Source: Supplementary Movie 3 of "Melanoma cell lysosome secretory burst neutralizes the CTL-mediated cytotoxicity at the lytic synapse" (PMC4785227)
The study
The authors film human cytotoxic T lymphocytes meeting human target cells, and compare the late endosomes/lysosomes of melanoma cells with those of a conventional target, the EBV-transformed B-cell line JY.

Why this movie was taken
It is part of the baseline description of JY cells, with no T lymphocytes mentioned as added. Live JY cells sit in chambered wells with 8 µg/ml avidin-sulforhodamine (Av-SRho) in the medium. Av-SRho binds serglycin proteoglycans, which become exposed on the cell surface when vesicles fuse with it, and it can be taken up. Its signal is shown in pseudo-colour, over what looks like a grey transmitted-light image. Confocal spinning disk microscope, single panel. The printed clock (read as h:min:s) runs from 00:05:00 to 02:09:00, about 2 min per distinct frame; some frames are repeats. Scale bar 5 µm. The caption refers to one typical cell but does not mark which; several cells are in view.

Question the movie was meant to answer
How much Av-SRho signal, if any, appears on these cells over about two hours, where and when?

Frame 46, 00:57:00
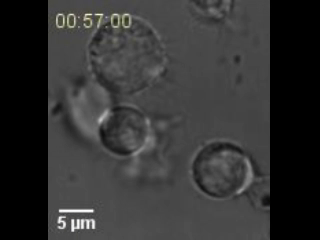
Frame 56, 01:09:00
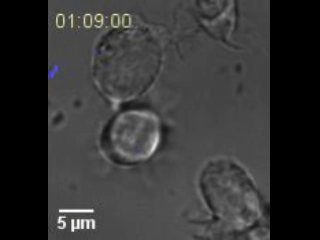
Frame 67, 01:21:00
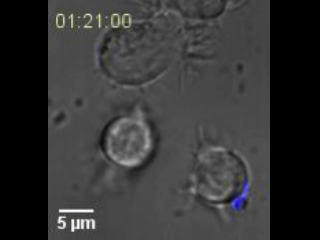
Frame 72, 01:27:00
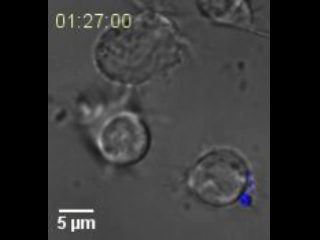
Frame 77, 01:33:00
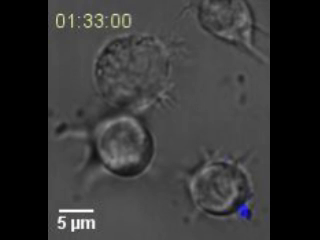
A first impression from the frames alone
An unmarked particle becomes the strongest Av-SRho object within minutes of being picked up. In the frames, the particle lies in probe-containing medium for over an hour with little or no signal. The cell covers it at 69-71 min, and at 73-75 min probe marks both the particle and a separate rim patch. By 83 min the particle is the strongest site in the movie. Probe-positive debris passed about 3-4 µm from it at 17-21 min without leaving a lasting mark, so nearby stained material was not enough. Inference: the cell may expose serglycin locally where it grips a foreign body, as a contact-triggered secretion or failed phagocytosis, and coat the particle. A strong rival is optical: the particle may have carried probe all along, outside the thin confocal section, and been lifted into it. Co-captured stained debris, or transfer from the arriving cell that touched this one at 67 min, also fits.

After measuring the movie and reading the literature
Cell picks up debris, then carries stain there
In one event at the edge of the picture, a B cell touches an unstained dark particle and minutes later carries bright probe there, but the cause was not tested and already stained debris lay beside the particle beforehand.

This is one event: one cell, one particle, one movie. The tests that would decide its cause (z-stack, fusion marker, serglycin-deficient cells) cannot be run on a single-plane movie. What follows separates what is seen from what is guessed.

Seen. A JY cell near the field edge reaches a dark particle about 2 µm wide. In 32 frames before contact the particle shows no clear probe. The cell covers it at 69-71 min; at 73 min summed signal goes from 0 to 22,633, with two foci, particle and rim. At 83 min it is the brightest site in the movie.

The label is lopsided and unsteady. In 26 of 29 later frames the cell-facing half is brighter, and never the reverse. In 2 of 29 the particle is bare while a patch sits about 1.7 µm away. Yet in 8 of 29 probe overlies even the far half, so the first reader's description holds for part of the time. The signal falls to 6,698 at 77 min, rises to 31,562, swings and ends at 2,586. That fits a lump turning or moving through a thin section better than a growing stable coat, though the 77-83 min rise could be new deposition.

Guessed. The first reader thought nearby stained material insufficient because debris at 17-21 min left no mark. But stained spots lie about 1-3 µm from the particle at 47 and 51 min, half cut by the crop, and the second focus at 73 min runs to the crop edge. My leading explanation, about 40%, is co-captured stained debris. Against it, those spots are weak, were seen in only two frames, and the particle then looked bare until 67 min; stained spots on two other cells did not last; and free debris was dimmer in total. Out-of-section label is about 20%.

Local secretion, about 15%, is not excluded. JY cells contain serglycin, and mouse B cells exocytose lysosomes at antigen-coated beads, but less at transferrin beads and mainly after 30-45 min. Five other movies show no comparable capture in sampled frames.

The paper reports no detectable exposure on conventional targets and plots JY traces near zero; it does not mention the event in passages read. I classify it as a probable artefact of debris or optics, not a proven one. Practical point: in such an assay, captured debris should be excluded before signal is called exocytosis.

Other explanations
1. Optical (0.20): labelled material present outside the section, lifted or rotated into it. For: swings up to about 3.5-fold per 2 min both ways; far half ranges 0-103. Against: particle sharp and unlabelled for over an hour while a cell patch was in the section; signal does not follow crude transmitted sharpness (r -0.12 to 0.10), a weak test that cannot measure depth.
2. Contact-triggered local exocytosis exposing serglycin (0.15). For: cell-facing in 26 of 29 frames, adjacent rim patch, rise 77-83 min, JY contain serglycin, B cells exocytose lysosomes at antigen beads. Against: near-maximal at first view, no fusion marker, no lasting coat, processes near the particle at 53-59 min gave none; published events came mainly at 30-45 min and were fewer with transferrin beads.
3. The cell's own earlier patch or ordinary surface probe gathered there (0.10). For: the patch had moved to that side. Against: at most 4,466 and absent over 20 min before.
4. Transfer from the cell that touched this one at 67 min (0.10). For: timing. Against: no probe on its visible part; most of it is out of field.
5. Other, about 0.05. Display or compression artefact rejected: signal in 29 of 29 post-contact frames.

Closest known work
Nearest opened: PMC8589448. Mouse B cells on antigen-coupled beads show local permeabilisation and lysosome exocytosis, less with transferrin beads. Same: B cell, bead-sized object, contact site. Differs: requires antigen-receptor recognition, events mostly 30-45 min, LIMP-2/TIRF readout with controls. What is left as new: only a human lymphoblastoid cell with an unidentified particle and an avidin probe, one uncontrolled event. PMC4791248 (opened at serglycin passages): EBV lymphoblastoid lines up-regulate serglycin and perlecan; that avidin may bind ligands other than serglycin is my inference. Not opened, search openings only: PMC3433671 (lymphoid serglycin), PMC5996070 (fluorescent avidin for mast cells). No report of this exact event found in 6 searches.

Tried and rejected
My earlier claim that probe does not coat the particle was too strong: a check shows it over the far half in 8 of 29 frames, so it was narrowed. Compression or masking artefact rejected. Steady accumulation not seen (r = -0.71 with time after 83 min). Transmitted-sharpness focus test uninformative. First automatic tracking slipped onto the cell edge at 81, 83 and 93 min; replaced by hand-seeded tracking, which assumes one fixed cell direction. No replicate in sampled frames of five movies.

